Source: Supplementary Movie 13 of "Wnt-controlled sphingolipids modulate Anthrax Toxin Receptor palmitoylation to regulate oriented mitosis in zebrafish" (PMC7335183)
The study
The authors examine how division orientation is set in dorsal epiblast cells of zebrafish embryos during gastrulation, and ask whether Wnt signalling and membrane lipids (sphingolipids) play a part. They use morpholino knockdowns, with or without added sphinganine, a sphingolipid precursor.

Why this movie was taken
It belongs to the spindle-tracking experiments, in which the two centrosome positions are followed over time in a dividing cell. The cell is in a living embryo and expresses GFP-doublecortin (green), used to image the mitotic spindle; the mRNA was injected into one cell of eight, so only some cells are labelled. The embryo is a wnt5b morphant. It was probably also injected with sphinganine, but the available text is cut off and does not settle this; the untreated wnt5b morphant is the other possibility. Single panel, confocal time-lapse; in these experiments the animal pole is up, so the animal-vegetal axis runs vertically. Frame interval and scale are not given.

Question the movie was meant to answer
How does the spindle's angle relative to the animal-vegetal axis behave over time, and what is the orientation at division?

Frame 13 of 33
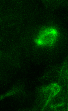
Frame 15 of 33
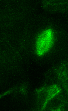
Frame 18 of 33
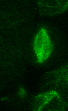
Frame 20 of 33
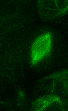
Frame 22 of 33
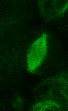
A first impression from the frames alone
The spindle is skewed when oblique and straightens when aligned. Seen: in frames 14-17 and again in 20-23 the spindle resembles a slanted parallelogram. The flank below the animal pole and the opposite flank above the vegetal pole run nearly along animal-vegetal, while the poles sit at opposite corners. In frames 18-19, near alignment, the outline is close to a symmetric lens. The skew has the same sense while the spindle turns toward the axis and after it turns away, so it appears to follow angle rather than turning direction. Inference: poles and spindle body may not rotate as one rigid unit. The body could be held nearer animal-vegetal while the poles are pulled off it, or the spindle may be twisted and seen from different tilts. Rigid whole-cell rotation alone would not easily produce a skew that comes and goes.

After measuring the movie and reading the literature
Apparent spindle skew is mostly a tilted lens
In one dividing zebrafish cell the spindle looks slanted when it points off the embryo's axis, but this look is nearly reproduced by simply tilting its own upright, tapered shape, leaving only a degree or two of real asymmetry that mostly runs opposite to the skew proposed.

What cannot be tested comes first: with one 2D microtubule channel, the chromosome plate and 3D shape are unavailable, so a subtle twist cannot be excluded. Everything below concerns one cell and ten frames.

The first reader saw the metaphase spindle look like a slanted parallelogram when oblique to the animal-vegetal axis and like a lens when aligned, and proposed that poles and body might not turn together. Where the flanks point is one question; whether the outline is skewed about its own pole axis is another.

The flanks are as described. In 6 of 8 oblique frames (15-17, 20-22) one opposite pair lies within 7 degrees of vertical. But the spindle tapers by roughly 25-30 degrees per side, and a symmetric lens tilted by about its own taper must do this. Rotating aligned frame 19 by computer predicts the flanks in frames 14-17 and 20-22 with 4.1 degrees rms error (worst 11.6, frame 14). Frame 23, longer and blunter, fits poorly.

A large skew is not there. The S-shaped departure of the mid-line is at most 4% of width and peaks in frame 18, which is nearly aligned; an injected 8% shear is recovered at 7-8%. Its size does not rise with tilt (rho -0.22), nor does it follow turning speed (rho +0.08).

Some measurements go against a perfectly symmetric lens. Shear is negative in 6 of 8 oblique frames, the mirror axis is rotated by 0.6-4.4 degrees in 9 of 10 frames, and the offset between body and pole axes varies with tilt (rho -0.79, neighbouring frames not independent). In those six frames the body lies farther from the animal-vegetal axis than the poles, opposite to the proposal. Frames 16-17 have the reader's sign, by 1-2 degrees; frame 18 has it by 4 degrees at a tilt of only 5.

Movie 12, tilted the other way, shows the same small opposite-sign trend in 6 of 8 frames. Movie 14, near horizontal throughout, gives conflicting measures. Movie 15 was not testable. The cause of this degree-sized residue is unknown; imaging bias was not excluded.

The paper measures centrosome positions and plots angle against time; I found no outline measurement. Supplementary Fig. 2 settles that Movie 13 is a wnt5b morphant with sphinganine. Human spindles are known to be twisted (PMC6120957), but nothing here shows that.

I conclude (about 88%) that the slanted look is mainly a tapered lens viewed at a tilt. The proposed non-rigid spindle is not supported, and no new result remains.

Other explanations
1) Body held nearer the animal-vegetal axis, poles pulled off (about 3%). Predicts body axis nearer vertical in oblique frames; opposite sign in 6 of 8 (14, 15, 20-23), right sign in 16-17, and largest right-signed value in frame 18 at only 5 deg tilt. 
2) Reverse non-rigidity, poles nearer the axis than the body (about 4% as real biology). Fits the small trend in Movies 12 and 13, but only 1-2 deg; does not explain the slanted look. 
3) Measurement bias, such as horizontal blur pulling the body axis toward horizontal: could give the Movie 12/13 residue; Movie 14 does not fit it. Not tested. 
4) Twisted spindle (about 2%): twist is real in human cells; untestable here without 3D. 
5) Motion during scanning (about 1%): predicts S following angular velocity; rho +0.08. 
6) Optical section of a tilted symmetric spindle: by geometry a section or projection of an axisymmetric body remains mirror-symmetric, so it cannot make an S-skew.

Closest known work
PMC6120957 (opened, passages only): human spindles are chiral, with helical bundles and model C- and S-shapes; same in concerning non-mirror-symmetric spindles, different in being 3D bundle geometry in human cells. PMC9235856 (not opened, opening of abstract): chirality peaks near anaphase onset. PMC7335183 (source, opened): pole-axis rotation only. Three other searches gave no direct match. Nothing is left as a new result; the 1-2 deg residue is unexplained and not established.

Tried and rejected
Tests that could not be run: chromosome-plate normal against pole axis, 3D reconstruction, laser cutting (single 2D microtubule channel). Interior texture orientation scattered -12 to +9 deg with low coherence: unused. Shoulder positions: no consistent offset. Mirror correlation on synthetics was not monotonic with injected shear in frames 14-16, so it is supporting only. Movie 14 frames 36-41 look skewed by eye but measure mainly as a one-sided bow (C 0.10-0.22), not an S-shear. My first statement that nothing depends on tilt was too broad: |S| does not, the signed tip-centroid offset does.

